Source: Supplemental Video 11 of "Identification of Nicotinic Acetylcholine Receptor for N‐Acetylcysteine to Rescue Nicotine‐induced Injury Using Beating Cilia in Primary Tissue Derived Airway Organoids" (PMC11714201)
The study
The authors grow organoids from human bronchial epithelial cells taken from surgical lung tissue. The organoids carry motile cilia on their outer surface. The authors use them to study cigarette smoke, nicotine, N-acetylcysteine and nicotinic acetylcholine receptors (nAChRs).

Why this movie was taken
To test the role of nAChRs in ciliary beating, organoids were kept in normal saline with adiphenine hydrochloride, an nAChR inhibitor. Label-free bright-field imaging, 100X oil objective; no fluorescent marker. Nine panels play together: rows are 10 mM (top), 5 mM (middle) and 0 mM adiphenine (bottom); columns are 0, 1 and 2 h of treatment, apparently the same organoid along each row. Each panel is a short clip; the hour labels are not a running clock. The methods give 10 s recordings per organoid; the time span and playback speed of these clips are not stated. Black wedges at panel edges are probably from software aligning each image to the first to remove whole-organoid movement. Scale bar 25 µm.

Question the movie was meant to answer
Does adiphenine change ciliary beating in airway organoids, and does any effect depend on concentration and treatment time?

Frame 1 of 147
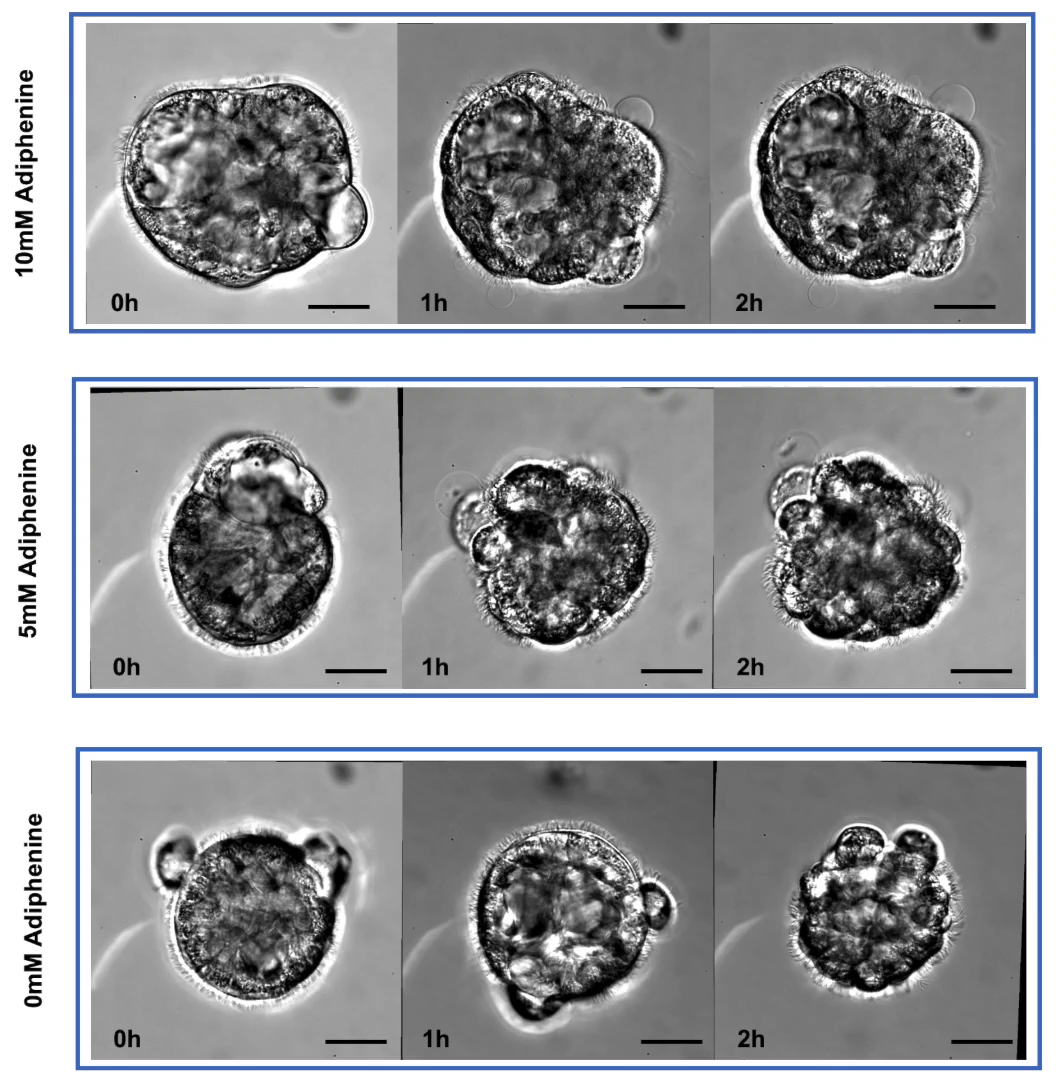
These airway organoids are small balls of bronchial epithelium turned apical side out, so multiciliated cells face the saline and a fringe of cilia surrounds each body. In each cilium, dynein motors burn ATP to slide microtubule doublets and bend the shaft; in the airway, coordinated beating moves mucus. Airway epithelial cells can make their own acetylcholine, and nicotinic receptors, which are cation channels, could tune beating through membrane voltage and calcium. Adiphenine tests that link, but it also blocks muscarinic receptors, and millimolar doses far exceed the micromolar range that usually inhibits nicotinic receptors, so general toxicity must stay in mind.

One still cannot show beating, but it shows that cilia remain attached in every condition, including after 2 h in 10 mM. The drug-treated epithelia look stressed: at 1 and 2 h, both doses show pale, thin-walled balloons at the surface, probably membrane blebs where the cortex has let go or swelling has occurred. I see no comparable balloons in the untreated row, although its organoid carries rounded, dense cells and is lobed by 2 h, so lobing alone is not a drug effect. The untreated outline differs so much between times that rotation or a different focal plane probably contributes.

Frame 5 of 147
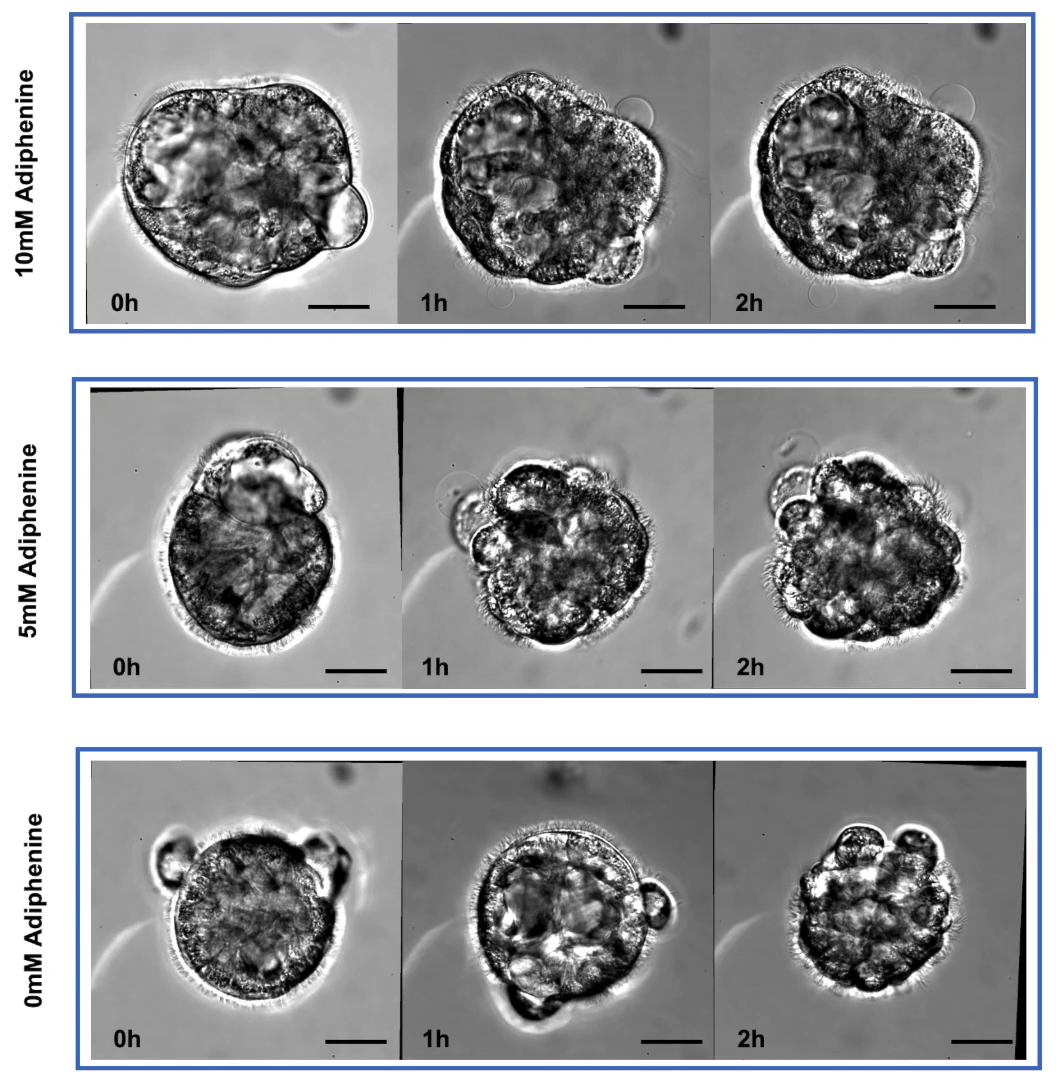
Cilia beat vigorously on all three organoids at 0 h, where the pattern of bright and dark tips in the fringe changes from frame to frame over epithelium that keeps its shape. That fits shafts repeatedly bending from fixed bases, with dynein driving each stroke. The untreated organoid keeps this activity at 1 and 2 h.

The 5 mM organoid at 1 h is also still beating: its tufts stand as separate shafts, but their tips take a new pose in each new image around most of the outline. By 2 h only short patches of its fringe move, while neighbouring tufts hold their pose. At 10 mM, cilia are present at 1 and 2 h but none visibly moves. Dynein-driven bending has therefore failed by 1 h at 10 mM and mostly by 2 h at 5 mM, through receptor block or through general loss of ATP or ion balance.

The pale balloons in both drug rows neither grow nor retract within this short stretch.

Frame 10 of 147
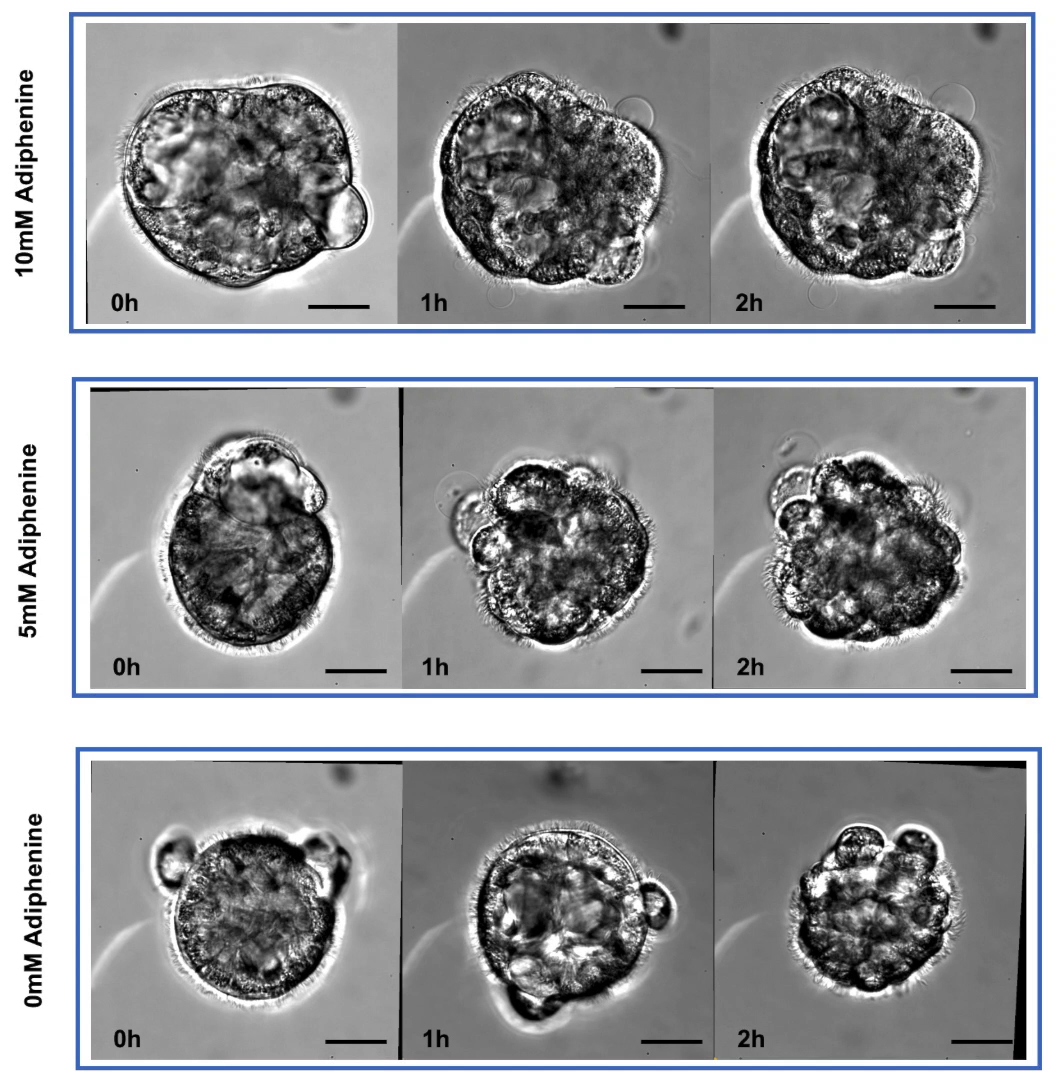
The contrast between conditions persists: cilia on all organoids at 0 h, on the untreated organoid at every time and on the 5 mM organoid at 1 h keep rearranging their tips, while the 10 mM fringes at 1 and 2 h stay frozen. At 5 mM, 2 h, a few patches still bend beside motionless tufts. Such patchiness suggests that some multiciliated cells fail before others. The images are too sparse to give a beat frequency, so slower beating in the still-active fringes would be missed.

A second clue lies between the hours. Cilia facing outward can propel apical-out organoids and make them spin. The 10 mM organoid shows almost the same face and internal pattern at 1 and 2 h, with its balloons in place, whereas the untreated one presents a very different view. This fits lost ciliary thrust by 1 h at 10 mM, and the motionless fringe supports it, although sticking to the dish could also hold the body still.

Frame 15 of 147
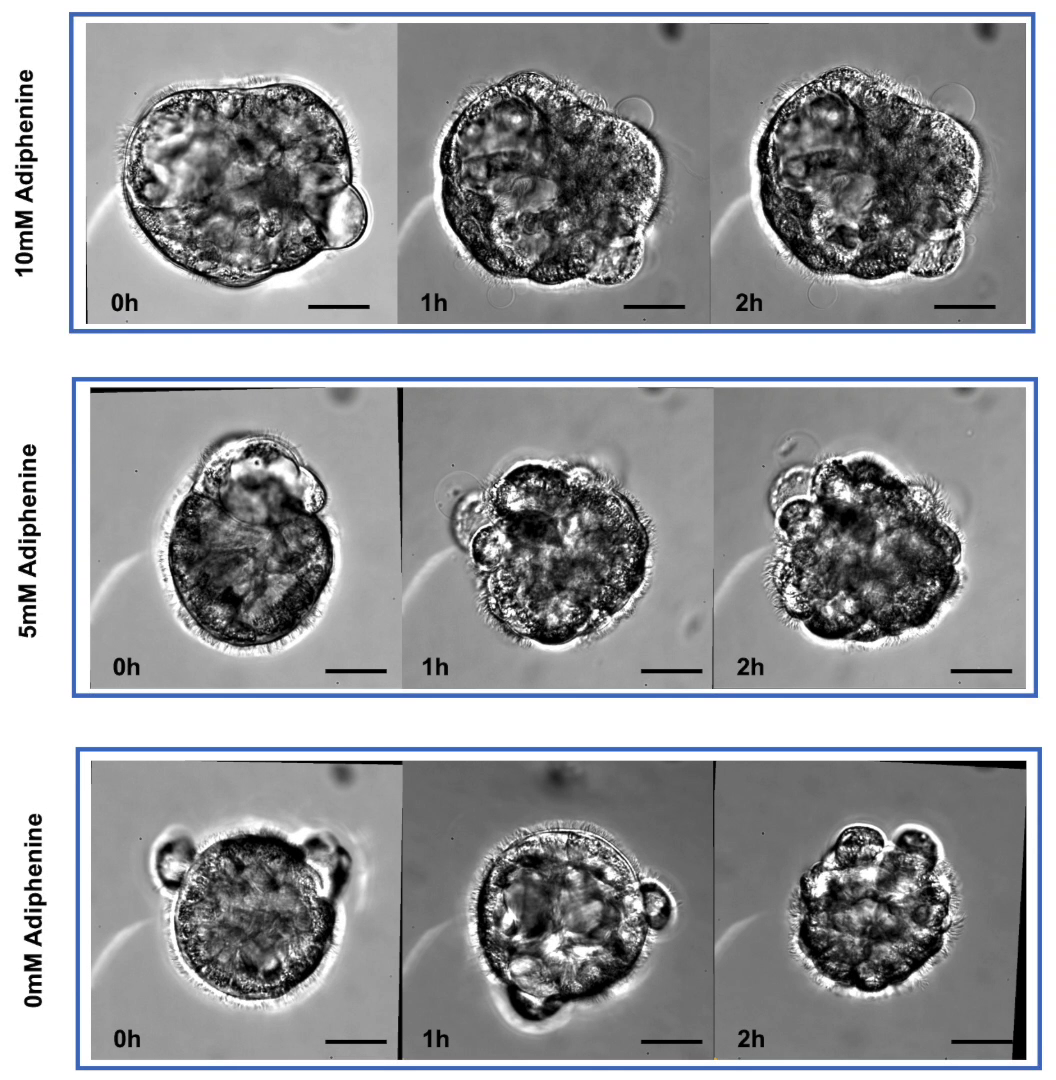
The system is in the same state as before. Cilia at 0 h in every row, in the untreated row at all times and on the 5 mM organoid at 1 h keep changing pose over steady epithelium. The 10 mM fringes at 1 and 2 h remain still, and the 5 mM fringe at 2 h moves only in patches.

The pale balloon on the 5 mM organoid at 1 h hardly moves, although many tufts around the same body are beating; only the small grain inside it wavers slightly. A still balloon is therefore no sign of still cilia. A taut, tethered balloon, or one lying away from the beating plane, would stay put. Its presence on a body with working cilia also suggests that membrane damage, if that is what it marks, does not by itself stop beating. It does not grow or retract here, so it probably formed between the recordings, not during this clip.

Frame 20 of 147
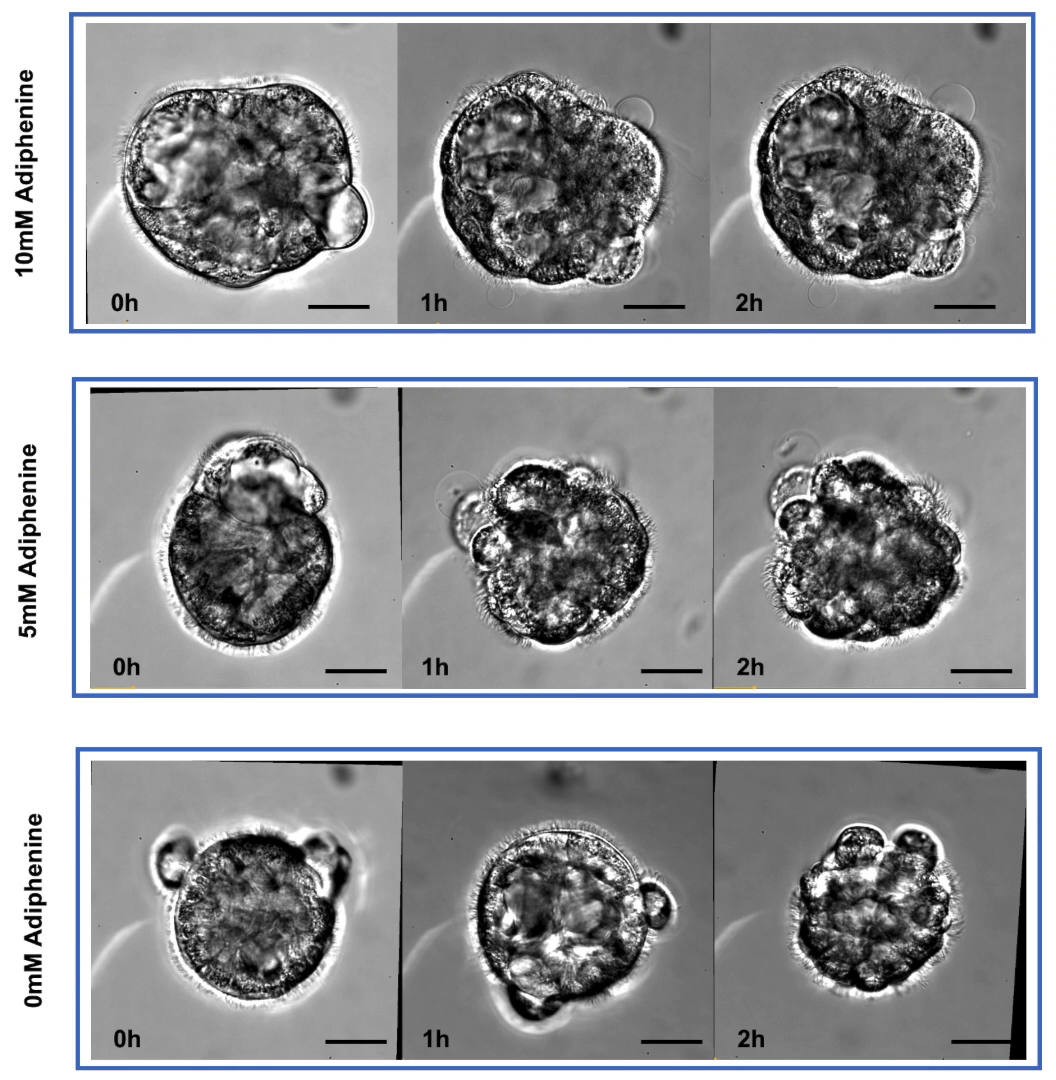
The organoids remain in the same state: epithelial bodies and surface balloons hold their shape, and ciliary bending is confined to the fringe. At 0 h, both drug-row organoids beat as plainly as the untreated one, so the later stillness at 10 mM developed after this starting point. Without a beat frequency, the active fringes cannot be ranked by speed.

The 0 h epithelia also refine the reading of damage. The 10 mM organoid already carries a smooth, clear bulge, and the 5 mM one a bright, lucent cap, so not every bulge can be blamed on prolonged treatment. Both have a sharp, refractile rim, perhaps a swollen cell or a fluid-filled pocket of epithelium. The faint, almost empty balloons at 1 and 2 h look more like detached plasma membrane and remain the better candidates for drug injury. Such injury could stop cilia through lost ATP or ion gradients, without any specific receptor effect.

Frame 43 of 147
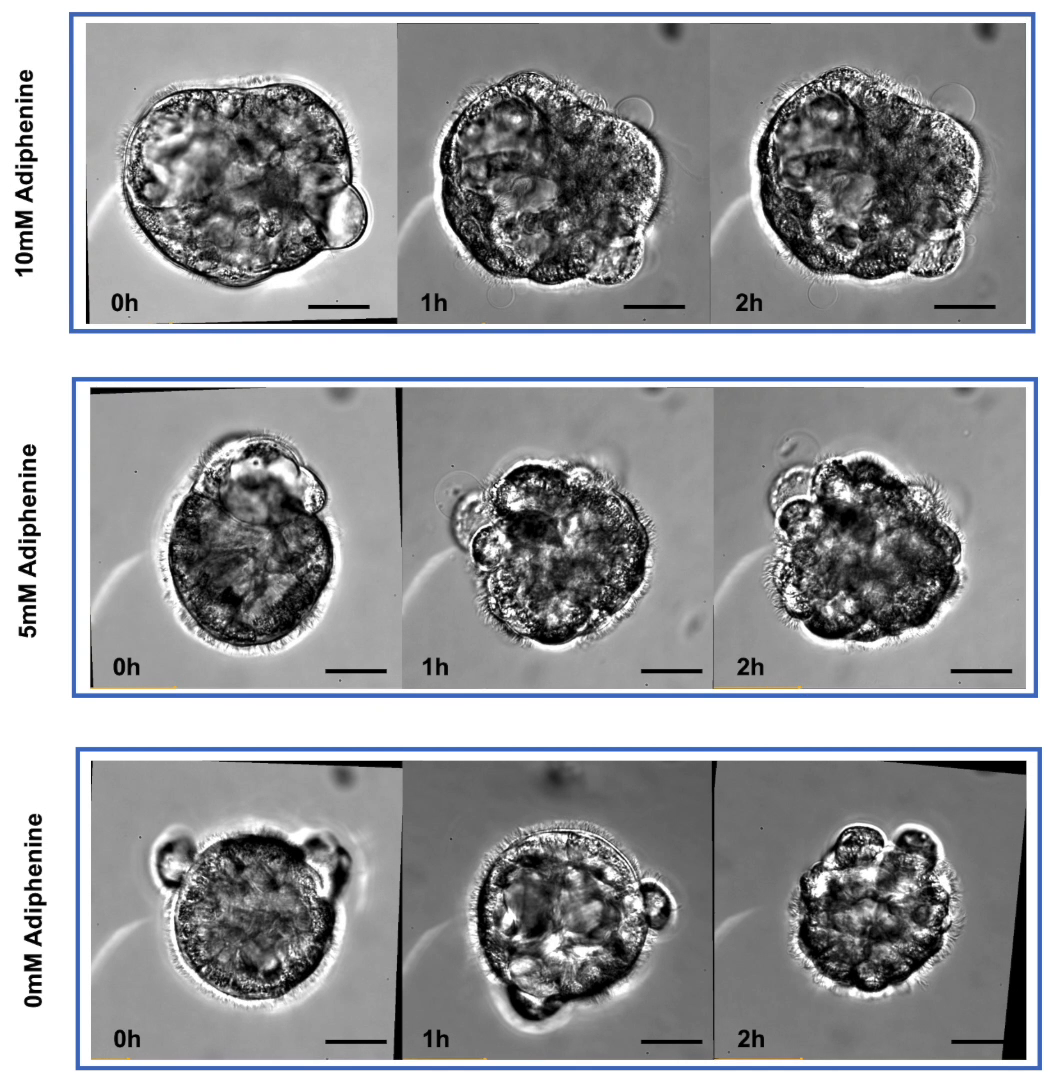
The 10 mM organoid at 0 h is probably being turned by its cilia, since dynein-driven strokes push on the saline and unbalanced thrust along the beating fringe puts a torque on the body. A slanted gap has opened along this panel's edge since the last note, as expected if alignment is cancelling a turn of one to one and a half degrees. The 5 mM organoid at 0 h and the untreated one at 0 h each turn by about a degree. The untreated organoid at 2 h turns by almost two, so its cilia may still drive movement.

The 10 mM organoid at 1 and 2 h and the 5 mM one at 2 h show no clear turn, which fits weak or absent thrust. But the 5 mM organoid at 1 h and the untreated one at 1 h hardly turn either, although cilia beat around much of both bodies. In nasal spheroids, too, healthy cilia may beat without spinning the body (PMC5364668). Sticking to the dish or balanced thrust can therefore hide beating, and saline currents could turn a body without it. Tilt is supporting evidence, not a measure of beating.

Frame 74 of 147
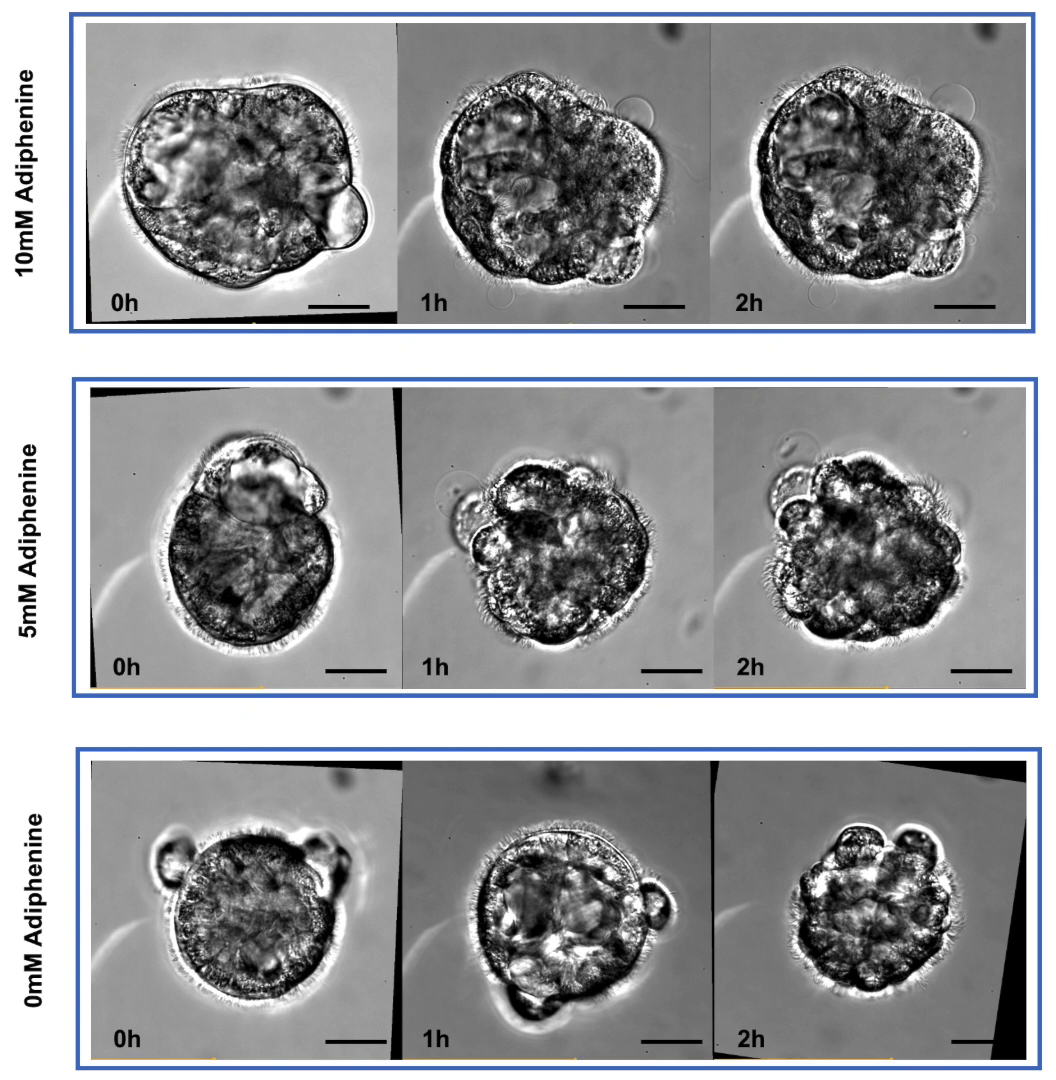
Cilia are probably still rotating the untreated organoid at 2 h: its alignment wedge widens by almost three degrees, while its lobes keep their arrangement and its fringe keeps changing. A small, steady imbalance in dynein-driven thrust around the fringe could do this. Two hours in saline alone does not abolish ciliary beating.

At 0 h, the 5 mM organoid turns a little more than another degree and the 10 mM one about half a degree, both in the opposite sense to the untreated one at 2 h. That could reflect how ciliated patches are arranged on each body, though separate recordings may also have different currents.

The 10 mM organoid still shows neither turning nor moving cilia at 1 or 2 h. The 5 mM organoid at 1 h barely turns although its tufts still beat, and at 2 h only patches of its fringe move. The two doses therefore do differ at 1 h, in the cilia themselves more than in body motion. The balloons do not visibly enlarge.

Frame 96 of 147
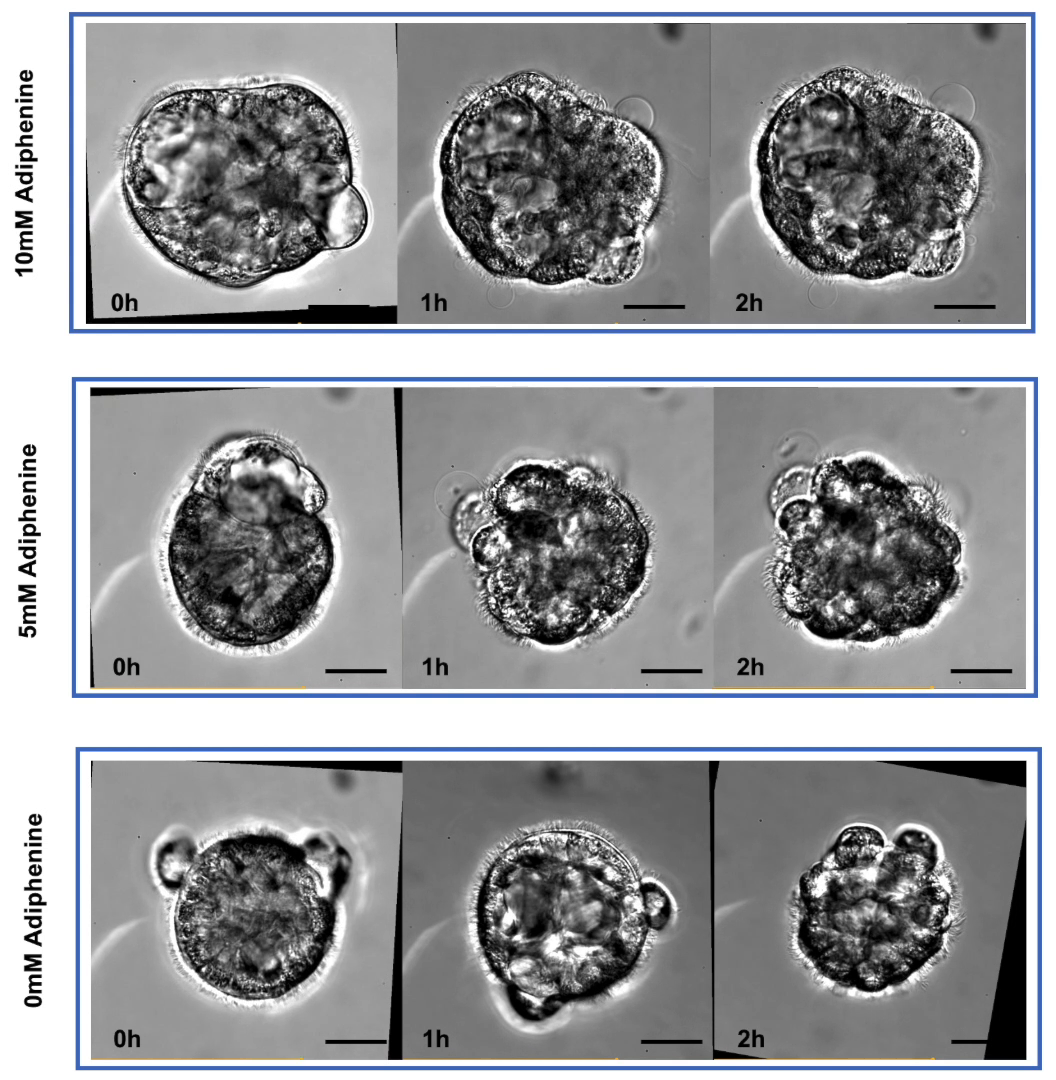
The untreated organoid at 2 h is probably still being turned by its cilia: its alignment wedge widens by about another degree and a half in the same sense, its lobes keep their arrangement and its fringe keeps beating. Because the sense does not reverse, a standing imbalance in dynein-driven thrust remains plausible, although a slow saline current would also turn the body one way.

The 10 mM organoid at 0 h gains about half a degree, with a little sideways drift, while the 5 mM organoid at 0 h swings back by a little under a degree. That reversal on a beating body fits thrust that fluctuates between patches better than a steady current. Such unequal motion before any prolonged exposure shows that body movement cannot rank the doses.

The cilia can. They remain still at 10 mM, 1 and 2 h, keep beating at 5 mM, 1 h, and move in patches at 5 mM, 2 h. The balloons neither enlarge nor burst, so the likely membrane injury is stable on this timescale. These frames do not separate nicotinic receptor block from general toxicity.

